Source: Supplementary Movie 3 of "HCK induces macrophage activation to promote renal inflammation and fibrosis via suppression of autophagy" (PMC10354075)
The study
The authors ask what HCK, a SRC family kinase, does in macrophages, using cultured cells and mouse kidney injury models, with HCK knockout or inhibitors.

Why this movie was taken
It is one of twelve movies of bone marrow-derived mouse macrophages embedded in Matrigel in a glass-bottom chamber: wild type (1-4), HCK knockout (5-8) and dasatinib-treated (9-12). By its number this one is wild type; nothing in the frames labels it. Single panel. Z stacks (30 µm steps) were projected, converted to 8-bit, thresholded and tracked with TrackMate in ImageJ. No fluorescent marker is mentioned. Each circle marks one detected cell (estimated object diameter set to 40 µm); the coloured lines appear to be cell tracks. Images were taken every 3 min for 10 h; the first 15 were removed for analysis, which would fit the 185 frames here. No clock or scale bar is printed.

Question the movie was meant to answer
How do wild-type macrophages move in a 3D matrix, and at what velocity, for comparison with the other groups?

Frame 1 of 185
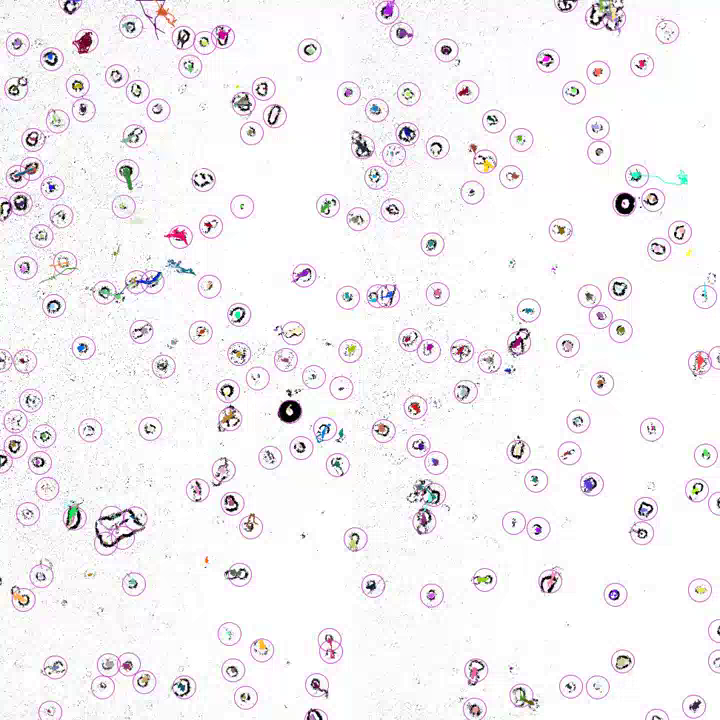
Bone marrow-derived macrophages, presumably wild type, sit scattered through Matrigel, a basement-membrane gel rich in laminin and collagen IV. To travel here, a macrophage must push actin-driven protrusions into the mesh, grip or squeeze through it, and pull its body along. In other studies, macrophages in dense Matrigel elongate and use podosome-like structures and proteases to open a path, and HCK supports this mode. These cells should therefore provide the baseline speed against which HCK loss or dasatinib, which blocks SRC family kinases among others, can be judged.

At this point, about 45 minutes into imaging, most macrophages are compact and rounded, with thresholded outlines filling roughly half of their 40 µm circles. Only a few are elongated or irregular, so most probably have not polarised strongly, although thresholding hides thin protrusions. The cells are mostly separate, with some pairs and clusters.

Long tracks already appear in this first frame, so they probably summarise the whole recording. Most are small tangles around a cell, suggesting local probing or jitter, while a few extend several cell diameters, suggesting a motile minority. One large outline carries several circles and may be a clump or debris, so its tracks are unreliable as single-cell migration.

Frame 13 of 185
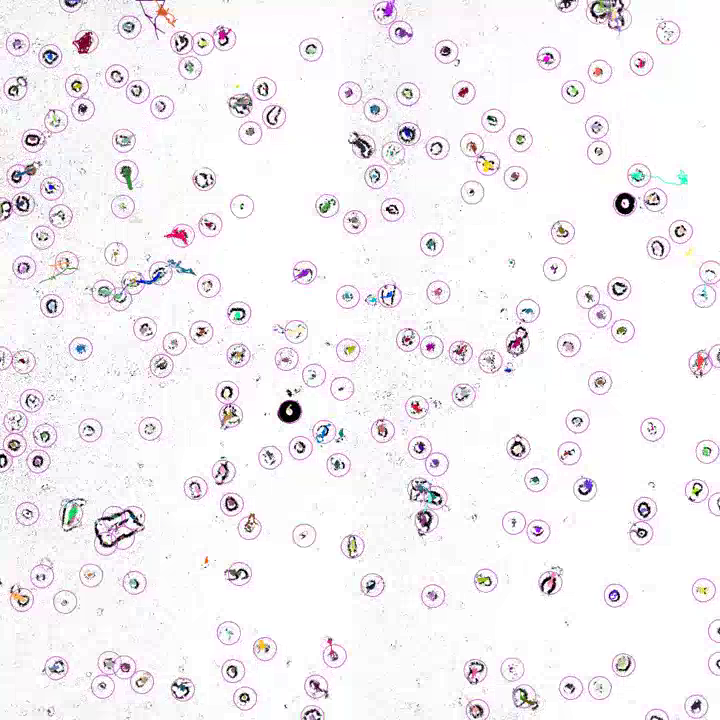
Over these 36 minutes the macrophages mostly hold their positions in the gel. Most remain compact and shift by less than half a 40 µm circle, consistent with cells that are held by the mesh or probe it without committing to a direction, though detection jitter contributes. A small minority moves further: one macrophage in the left-hand chain advances about 20 µm along its track. Most of that comes as a single step between about frames 4 and 8, at roughly 1.5 µm per minute, and the cell is still before and after it. Such a cell has probably built a polarised actin front for a few minutes and found or made enough space for its body.

Near the large clump, a lens-shaped object broadens by about frame 7 and stays broad, while hardly moving. It could be a macrophage spreading, or a cluster rearranging or shifting in depth; the outline cannot decide.

The plotted paths do not grow as cells move, which supports reading them as whole-recording summaries. Faint cells gain and lose circles without visible division or death, so detection counts do not measure survival.

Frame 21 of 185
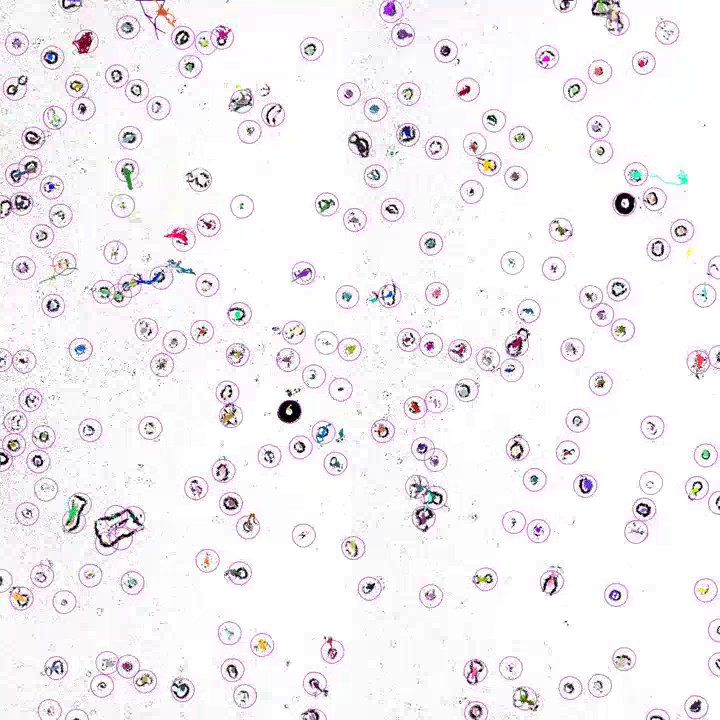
Over these 24 minutes the macrophages still mostly stay put, but a few reshape without travelling, which suggests that in this gel protrusion often occurs without the rest of the body following. The clearest case is a solitary cell above the left-hand chain. It turns from a compact ring into an elongated, two-lobed outline by about frame 16 and holds that shape, while its centre shifts only about 10 µm toward the new lobe. It has probably pushed an actin-driven front into the mesh, although a change in depth could also alter the outline.

The lens-shaped object did not stay broad: it is now slimmer and longer, roughly 65 µm, which fits elongation better than simple spreading but could still be more than one cell.

The chain cells shift by about 10 µm or less. The cell with the long track near a dark sphere remains at one end, so if tracks summarise the recording, its run comes later. Both dark spheres, probably beads or debris, stay fixed, making field-wide drift an unlikely cause of these shifts.

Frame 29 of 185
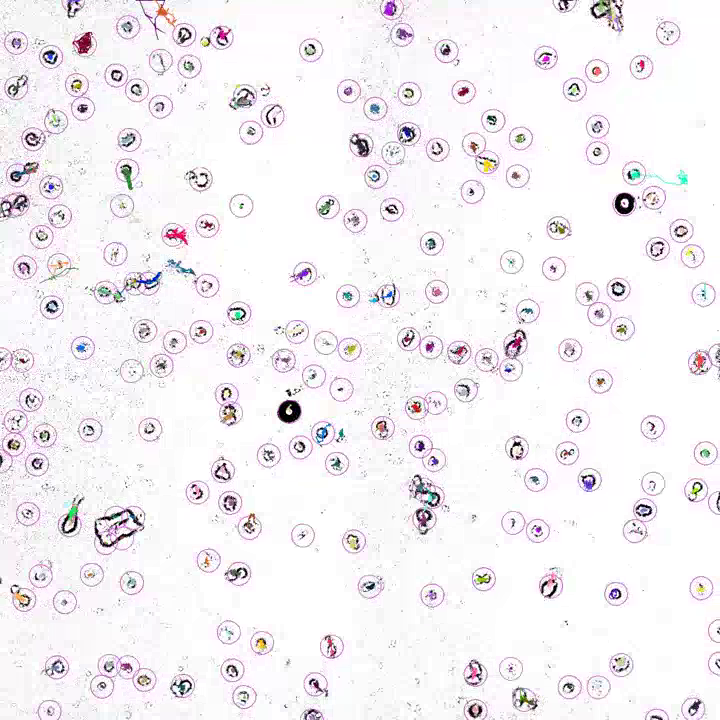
A few macrophages now move in short bursts and then stop, which suggests that travel through this gel is intermittent rather than steady. In the left-hand chain, the cell nearest the middle of the field shifts 20-25 µm back toward its neighbour. It makes most of this move in the first 9 minutes, at about 2 µm per minute, and then pauses beside it. The pair may have made contact, but one meeting is not evidence of attraction. Just above the chain, an irregular macrophage with a compact, tangled track also steps about 20 µm, away from the middle of the field, in roughly 12 minutes. A pause could reflect loss of the leading actin front or a tight spot in the mesh, and the frames cannot separate these.

The lens-shaped object pinches into two lobes joined by a neck by about frames 25-27, then becomes pear-shaped. Its bulk now fills the base and a narrow extension remains at the opposite end. If it is a single cell, its cytoplasm has probably moved into the base, with the extension as a retracting tail or a new protrusion; two cells would also give two lobes.

Near the clump, an oval macrophage becomes triangular without travelling, again showing shape change uncoupled from displacement. Most other cells stay compact and in place.

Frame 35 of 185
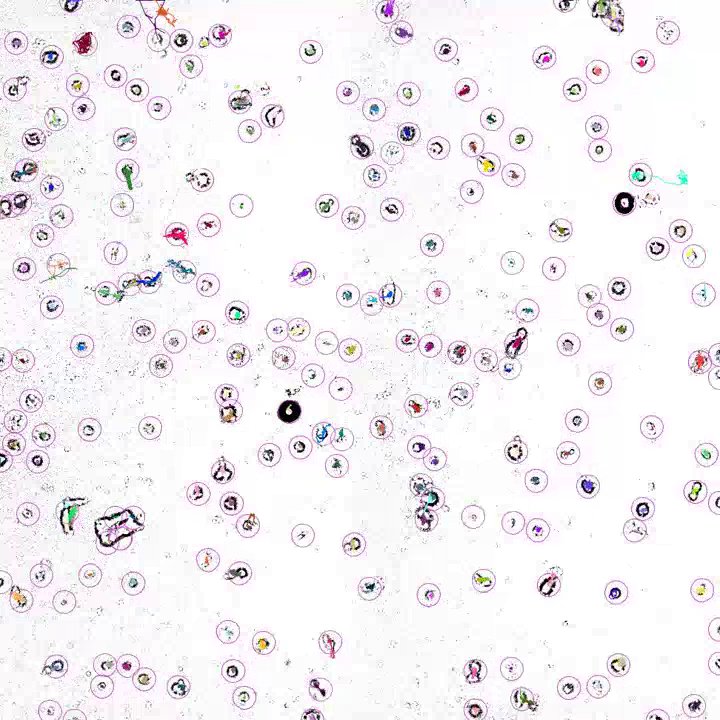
The lens-shaped object by the clump remodels most. Its narrow extension widens into a broad, hooked end while the former bulk narrows, and by frame 33 most of its width lies at the opposite end. If this is one macrophage, the extension was more likely a new protrusion than a retracting tail, and the cell may be shifting its volume into space opened there. It still has not clearly travelled, and two overlapping cells remain possible.

The triangular macrophage nearby keeps a small knob at its apex, again without moving its body. A compact cell in the centre-right shows a similar knob that appears, fades and returns, which suggests repeated short-lived probing, although thresholding could exaggerate it.

The long-track cell near the dark sphere has moved only about 10 µm along its path, perhaps the beginning of its run. Beside the left-hand chain, a faint macrophage starts to creep toward it, by roughly 10-15 µm. Most others remain in place, so shape dynamics still far exceed net migration.

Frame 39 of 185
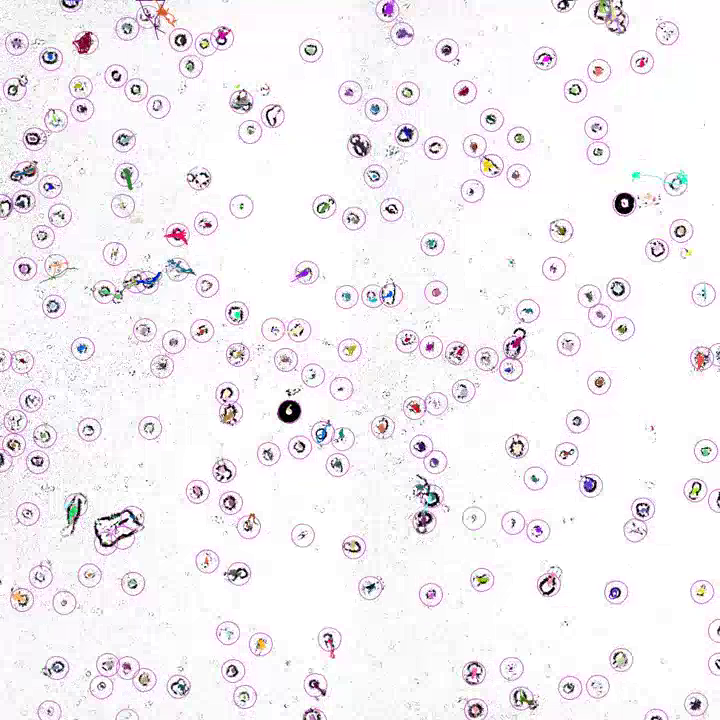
The macrophage near the dark sphere now makes the run its track predicted. It hardly moves in the first 3 minutes, then covers about 60 µm in the next 9, with the longest step first, and reaches the tangled far end of its path. That is roughly 7 µm per minute, three to five times faster than the chain cell's short steps earlier, while the sphere stays fixed.

Its outline stays compact, without the long body expected of a cell slowly boring through dense matrix. In other work, macrophages cross porous matrix as round, fast, ROCK-dependent cells that squeeze through pores (PMC4594015). This cell probably did the same through loose gel or an existing gap, but passive slippage in a fluid pocket would look similar. The tangles at both ends suggest confinement before and after the run.

The lens-shaped object narrows into a spindle and loses its hook, and the triangular macrophage rounds up again, so these protrusions were reversible and did not lead to travel here. Most other cells remain in place.

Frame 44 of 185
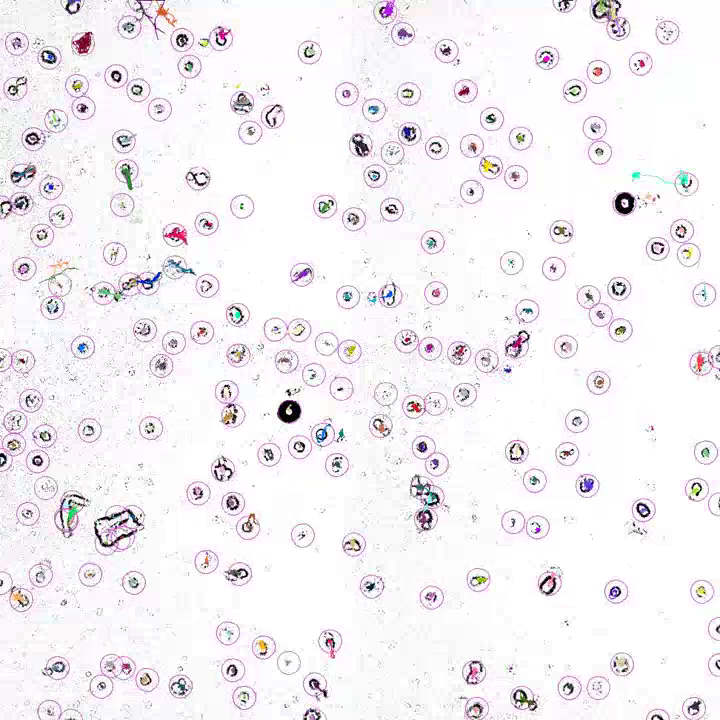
The fast macrophage near the dark sphere has stopped travelling: it drifts only about 10-20 µm over these 15 minutes and stays at the far end of its path. A compact cell that runs and then lingers fits brief squeezing between confining pockets. Passive slippage remains possible, though continuous flow would have carried it further.

The lens-shaped object bends from a spindle back into a broad hook facing the clump, while its base hardly moves. The hook's return supports repeated extension and retraction around a held base, but the object now carries two circles, so a cell pair remains possible.

In the stacked group right of centre, the topmost macrophage loses its curved extension and becomes blockier, probably by pulling it back. A two-lobed cell in the centre-right slims and tilts, keeping its knob without travelling. Most others stay in place, so protrusion still seldom becomes migration.

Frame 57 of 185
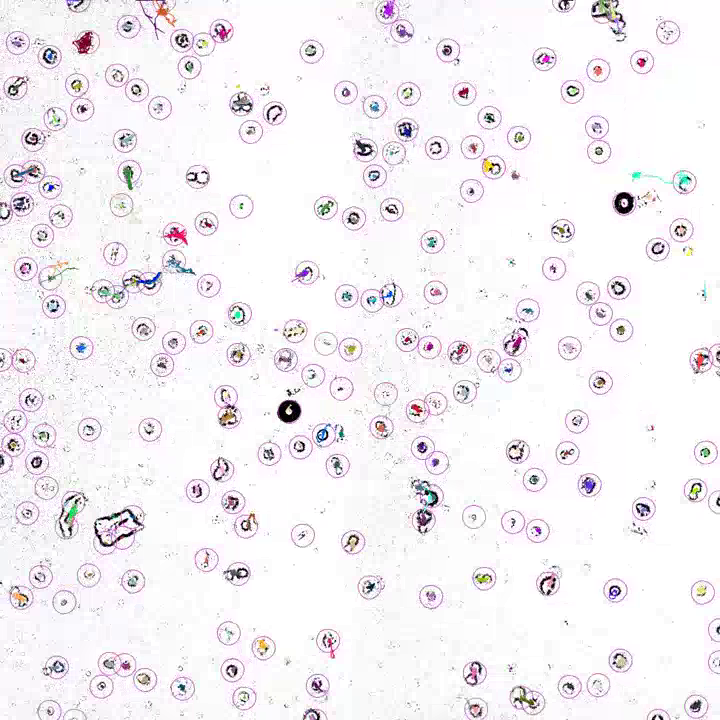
The macrophages go through 39 minutes of local remodelling with almost no net travel, which strengthens the picture of rare bursts separated by long pauses. The fast macrophage near the dark sphere wobbles by 10-25 µm around the end of its run for the first half hour or so and then settles, so it behaves like a cell lodged in a new pocket and still testing its walls; a steady current would have carried it on. The chain cells also hold their places.

The lens-shaped object keeps its hook for most of the interval, then narrows into a slim, two-lobed body by frame 57. This repeats its extension and retraction without moving its base, although a pair of cells still fits.

A dark macrophage above the field's centre stays oval, with a rounded knob at one end, until about frame 55. Within the next 6 minutes the knob is gone and the body is broad and angular, while its centre shifts only about 10 µm. It has probably drawn a large bleb or lobe back into the body through rapid cortical remodelling.

The solitary two-lobed cell has kept that form for about two hours. I earlier favoured a protrusion, but division or two overlapping cells should also be considered.

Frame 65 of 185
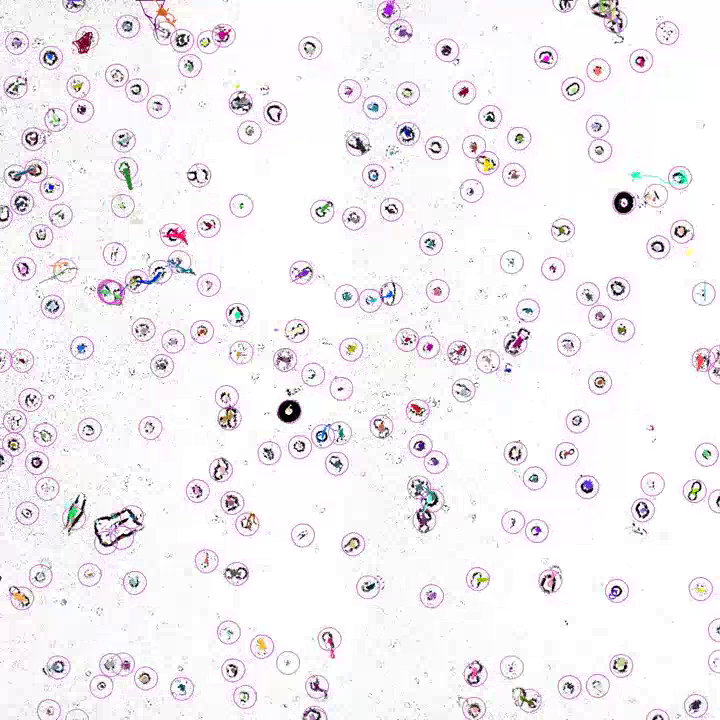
Another macrophage makes a short burst and stops, this time reversing a meeting seen earlier. In the left-hand chain, the cell that had paused beside its neighbour for well over an hour moves about 25 µm back along its track toward the middle of the field. Most of the move falls within about 6-9 minutes, ending near frame 62, so its speed is roughly 3 µm per minute. The earlier pause was therefore not lasting adhesion; the cell probably rebuilt an actin front on the side facing the space it had already passed through, where resistance may be lower.

At the chain's other end, circles pile up around two neighbouring cells at frame 65, but both outlines remain separate, so nothing suggests fusion.

The dark macrophage above centre draws its hooked shape into a slanted spindle and shifts only 10-15 µm. The lens-shaped object shortens into a spindle with pointed ends, its base still held. The fast cell near the dark sphere drifts about 10 µm and remains lodged.

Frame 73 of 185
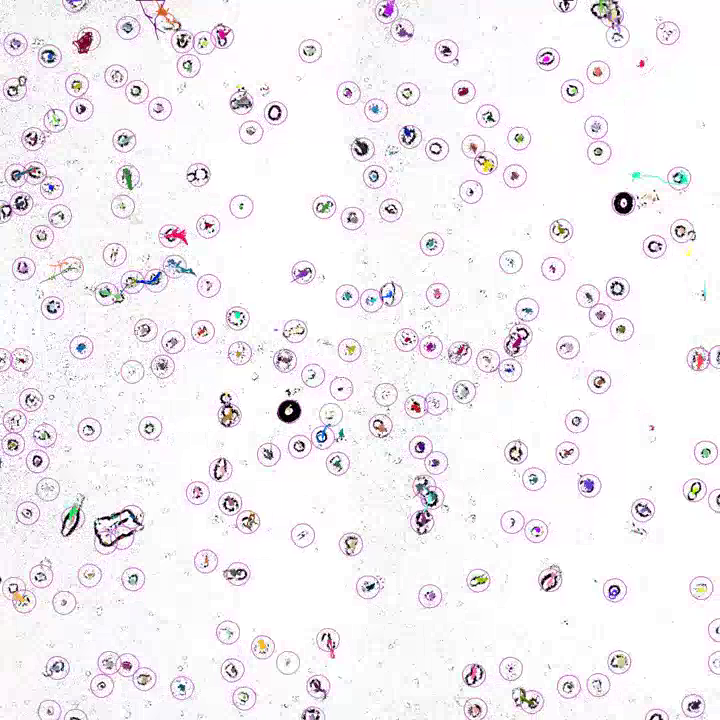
The macrophages mostly keep remodelling in place over these 24 minutes, so changes of shape still rarely become travel. In the left-hand chain, the cell that had backed away from its neighbour holds its new position, then slips roughly 10-15 µm back, mostly in the last 3 minutes. Its to-and-fro use of one path fits a cell reusing space it has already opened, although compliant gel could also recoil. At the chain's other end, the two close neighbours keep separate outlines and stay put.

The lens-shaped object becomes a teardrop: its bulk now fills the base, trailing a thin extension on the opposite end. If single, it may be redistributing its volume or retracting a tail, but it has not clearly migrated. The dark macrophage above centre gathers its slanted spindle into a compact body, probably by withdrawing its protrusion. The fast cell near the dark sphere remains lodged, now for about 100 minutes.

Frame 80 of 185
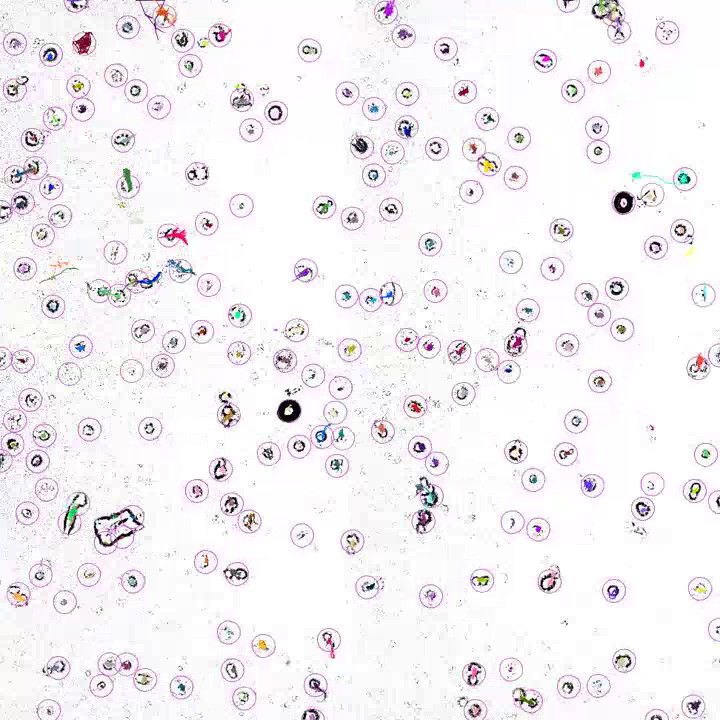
The back-stepping macrophage in the left-hand chain continues toward its neighbour, closing roughly another 10-15 µm, most of it by frame 75, and then largely staying put. Two successive steps in the same direction fit active reuse of an opened path better than a single elastic recoil of the gel, although slow relaxation is still possible. A second macrophage, well above the chain on a short straight track, also steps about 15-20 µm toward the chain in the first 3 minutes and stays at the far end of its path, after more than three hours at the other end.

The lens-shaped object reverses its teardrop form: the end opposite the base swells into a curved lobe while the former bulk slims, so its shape again swings about a held base. If it is one cell, contraction at one end may drive cytoplasm into the other. The lobe's return argues against the extension having been a tail of a departing cell, but two detections now mark it and a pair still fits.

The dark macrophage above centre re-extends into a slanted spindle by frame 77, then becomes stubbier by frame 80, again without travelling. The fast cell near the dark sphere shifts only about 10 µm and remains lodged, so pauses still dominate.

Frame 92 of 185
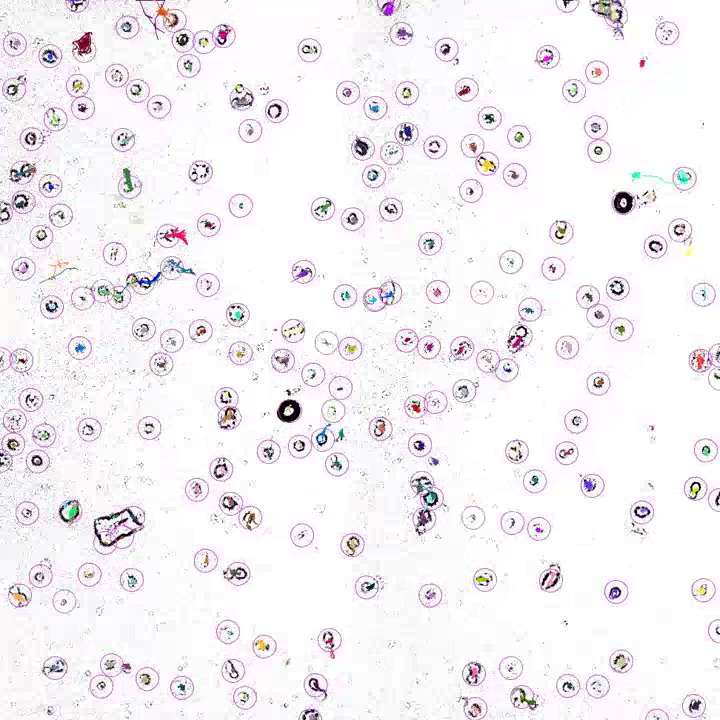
The lens-shaped object lets go of its base, the first time that end has moved far. Within the first 3 minutes the long stalk that had been held for four hours is drawn about 20 µm or more into the opposite lobe, which briefly becomes broad and box-shaped. The body then tapers to a stubby teardrop, a pointed oval and an almost round form by frame 92, its length falling from roughly 70 to 40 µm. If it is one macrophage, the attachment or constriction at the base probably gave way and actomyosin tension pulled the rear in at once, as in rear release during migration, but without any onward travel. This compact form and single detection favour one cell over a side-by-side pair, though two cells could still overlap in depth.

The solitary two-lobed cell above the left-hand chain is also a nearly round ring again. That weakens division as an explanation and fits reversible protrusion or a shift in depth. The dark macrophage above centre has become more compact too.

The back-stepping chain cell shifts only about 10 µm closer to its neighbour, and the fast cell near the dark sphere remains lodged. Rounding up without travel is therefore the main change here.

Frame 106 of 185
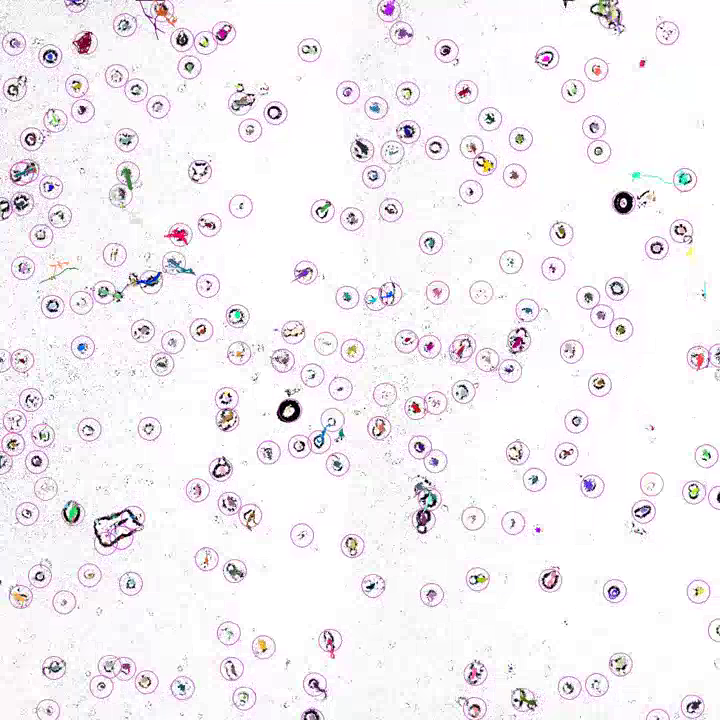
Local travel resumes in a few macrophages after the rounding-up phase, again as short steps along paths they already occupied. Above the left-hand chain, one cell stays put for about half an hour, then moves roughly 20-25 µm back up its straight track, away from the chain, within about 9 minutes, or about 2.5 µm per minute. In the last 6 minutes a second, ring-like outline appears beside its path where none was visible before. It does not grow out of the small stationary speck nearby, so it is probably another macrophage arriving from a different depth of the gel.

Nearer the chain, an irregular macrophage reaches away from the middle of the field with a long protrusion by about frames 98-101, then becomes compact as its centre shifts about 25 µm the other way by frame 106. It has probably withdrawn that protrusion, with contraction pulling the body back.

The back-stepping chain cell reverses again, by about 10-15 µm, which fits shuttling in a shared space. The lens-shaped object stays compact and almost round, and the fast cell near the dark sphere remains lodged.

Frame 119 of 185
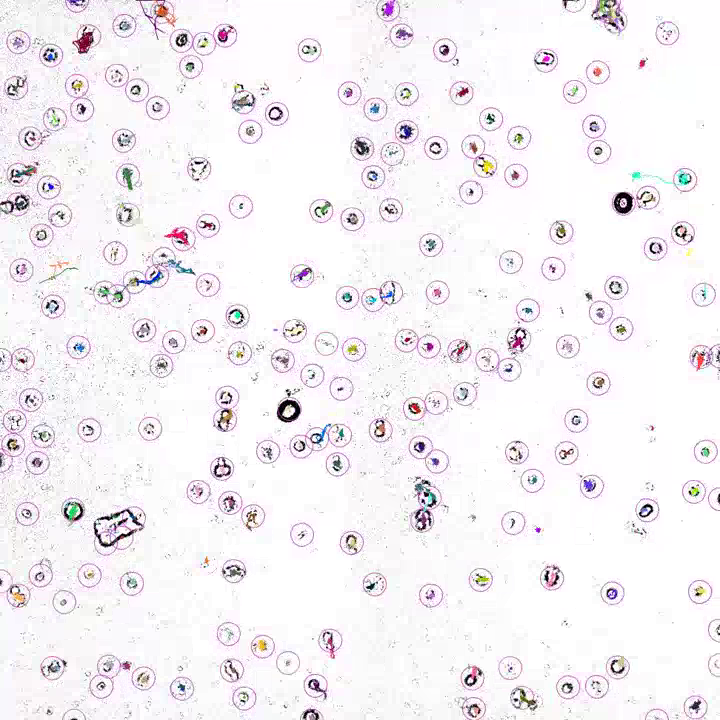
One macrophage now makes a real crossing while most stay held by the gel. The ring-like cell that had appeared above the left-hand chain wavers by only 10-15 µm for about half an hour. It then moves about 40 µm toward the chain in the last 9 minutes, roughly 4.5 µm per minute, passing the small speck, which does not move. Its outline travels with it and changes shape from frame to frame, so this is a moving cell and not an object merely rising into view. The straight-track cell next to it barely moves, which rules out drift or a local shift of the gel. The cell has probably found looser gel or an opening on that side and squeezed through it.

Nearer the chain, the irregular macrophage keeps its new position, so its last step was not immediately undone. A fainter macrophage close to the chain's end shifts about 20 µm away from the middle of the field, mostly around frames 115-117, although its outline is weak. The back-stepping chain cell moves only about 10-15 µm farther from its neighbour.

The lens-shaped object stays nearly round. The fast macrophage near the dark sphere remains lodged, so long holds still limit net migration.

